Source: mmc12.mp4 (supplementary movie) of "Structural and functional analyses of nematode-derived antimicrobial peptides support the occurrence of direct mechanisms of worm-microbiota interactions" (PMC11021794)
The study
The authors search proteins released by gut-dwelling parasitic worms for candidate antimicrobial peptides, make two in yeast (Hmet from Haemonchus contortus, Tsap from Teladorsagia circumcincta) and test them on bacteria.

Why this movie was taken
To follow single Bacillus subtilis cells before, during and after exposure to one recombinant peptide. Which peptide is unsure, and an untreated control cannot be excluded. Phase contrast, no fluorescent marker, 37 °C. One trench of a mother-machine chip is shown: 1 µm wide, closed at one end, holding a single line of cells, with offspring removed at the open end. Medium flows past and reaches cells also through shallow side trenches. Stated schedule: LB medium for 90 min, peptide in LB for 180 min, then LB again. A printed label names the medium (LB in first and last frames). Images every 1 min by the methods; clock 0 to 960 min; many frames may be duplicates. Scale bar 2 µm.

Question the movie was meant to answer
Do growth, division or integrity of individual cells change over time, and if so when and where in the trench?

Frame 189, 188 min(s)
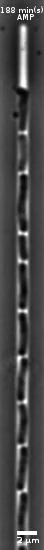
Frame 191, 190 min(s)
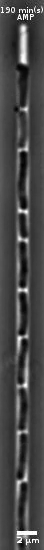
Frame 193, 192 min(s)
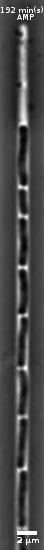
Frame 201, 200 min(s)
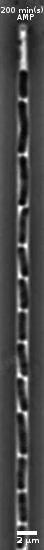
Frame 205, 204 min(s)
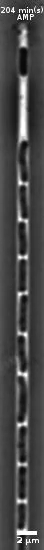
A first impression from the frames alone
Sister pairs appear to lyse together, and the unequally divided pair is the exception. Seen: order and lengths suggest that the three innermost cells at 164 min (about 6.6, 5.8 and 5.3 µm) became cells 1+2, 3+4 and 5+6 by 188 min. Cells 1 and 2 lyse within the same 2 min (190-192), as do 5 and 6 (202-204). Pair 3+4 arose from an uneven division (about 4.3 and 2 µm at 166-170). Its long cell bursts at 194-196, while the short one stays dense and is lost only at 314-316. This reorders the notes: deaths that seemed to skip a cell become deaths by family. Inference: the time of lysis may be set in the mother before septation, for example by prophage induction or a shared dose of envelope damage, and an unequal split may divide that fate unequally. Shared position and lytic factors passing between touching cells are alternatives, because sisters are also neighbours.

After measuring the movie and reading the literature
Sister bacteria sometimes burst together, sometimes not
In two movies of bacteria in narrow trenches, all four double disappearances found within one 2-minute step were sister cells, but four other sister pairs had different fates, so being sisters does not by itself set when a cell bursts.

What could not be tested comes first. There is no untreated trench, no marker for septum, membrane or prophage, and only two trenches, so cause is open. The one part of the idea that could be tested, that unequal division is the exception, came out against it.

The first reader's observation holds. At 164-170 min the three innermost cells divide in place, giving pairs 1+2, 3+4 and 5+6. Cells 1 and 2 disappear between 190 and 192 min, leaving debris; cell 3 is gone by 196; cells 5 and 6 disappear between 202 and 204. The short cell 4 (2.7 µm; sister 5.1) survives, never divides, fades from about 290 min and is gone at 316. These are losses and not sliding: lengths behind each gap match. A similar gap at 274 min is only sliding.

The second movie gives two more double losses, at 174-176 and 694-696 min, both sisters. The first pair had a septum at most 2 min old and may have been one unit. So 4 of 4 double losses found are sisters (chance about 1 in 16), but leaving out the pairs that suggested the idea it is 2 of 2 (1 in 4). The automatic search missed known events, so the list may be incomplete.

Against the rule, 4 of 8 sister pairs with a loss did not go together. In mmc13 a mother divides at 298 min into equal daughters (5.23 and 5.26 µm); the inner one pales and is lost by about 346, the outer one divides twice. In the main movie one half of a dividing cell apparently goes at 606-608, and a swollen cell goes alone at 612-614. Pair 3+4 is the fourth. Non-sisters 2 and 3 also went only about 4 min apart.

Before the bursts, growth over 14 min rises from 5% in cell 1 to 31% in cell 6 and 67% in the next family. Depth matters, and within this window kinship and position cannot be separated (p = 0.3). My reading, by inference, is that injured sisters are sometimes still joined or pressed together, so one burst can take both. A fate fixed in the mother is not shown.

The paper tracks lineages and counts lysis but does not compare sisters; its control also lyses at about half the Hmet rate. Its position plot shows slower growth near the open end, opposite to this trench. Dying B. subtilis are known to damage neighbours. The useful test is sister versus non-sister neighbours across all trenches, including the PBS lane.

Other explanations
(a) Position, with sisters being neighbours (about 30%). For: losses run inside to outside (192, 196, 204) and growth is graded with depth. Against: cell 4 is skipped; the mid-trench pair at 694-696 has unaffected neighbours. In the window, 2 of 3 sister pairs versus 0 of 2 adjacent non-sister pairs is exact p = 0.3, so position is not excluded.

(b) Fate set in the mother, by prophage or shared dose (about 15%). For: cells 5 and 6 grow alike (30, 31%), half as fast as family 7. Against: sisters 3 and 4 differ (23, 9%), and four pairs have different fates:
- Main 3+4 (uneven).
- mmc13 at 298: equal division (5.23/5.26 µm); the inner cell fades and is lost at about 342-346, its sister divides at 312-316 and 334-338.
- Main 606-608: a 5.4 µm cell becomes 3.2 µm; one half apparently lost, though no septum was resolved beforehand.
- Main 612-614: a swollen cell goes alone; part of its sister's line lives on.
No marker tests prophage.

(c) Lytic enzymes from a burst cell (about 10%, overlaps the main reading). Shown for neighbours in PMC5589764, but 3 beside 2, and 4 beside 3, do not lyse at once.

(d) Column slip mistaken for lysis. Excluded for 190-196 and 202-204 by length order and debris; true of 272-274 in main and 264-266 in mmc13.

(e) Disturbance at 186-190, when the column slides inward and debris appears. May trigger bursts; does not explain pairing.

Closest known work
Nearest, PMC5589764 (opened, passages): in B. subtilis, prophage endolysin from dying cells damages walls of neighbours. Same: species, damage passing between touching cells. Differs: vesicle release, neighbours not sorted by kinship in the passages read, no peptide.
PMC6298785 (opened, passages): E. coli cells take up LL37 more often late in the division cycle, and the peptide binds septa. Differs: Gram-negative, growth arrest, no sister lysis timing in the passages read.
PMC13729185 (not opened; abstract opening only): B. subtilis subpopulation lysis in ytr mutants.
PMC11021794 (opened): source, no kinship analysis.
Left as new: only that four double losses in two trenches were sisters, with half of affected pairs discordant. Sister correlation under antibiotics is known to me from memory; searches did not return it, so it is a lead and not a test.

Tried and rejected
Three automatic length-matching searches for all losses. The last, tested on seven hand-checked events, recovered 202-204 exactly, flagged 190-192, 194-196, 612-614 and 694-696 (sometimes with the wrong cell), missed 314-316 and 174-176, and gave many false alarms at the field edge. The list of losses, and so the 4 of 4 and 4 of 8 counts, may be incomplete; double losses of non-sisters could have been missed. Gap onset as a lysis marker was rejected because the column slides. A kymograph used a wrong column. Cell 4 fade values in a check included empty lumen and were replaced by a check. A check lengths for mmc13 at 176 min do not describe the lost pair and are not used. The statement that pair 1+2 pales together was dropped, because cell 1 reads dark again at 188-190.

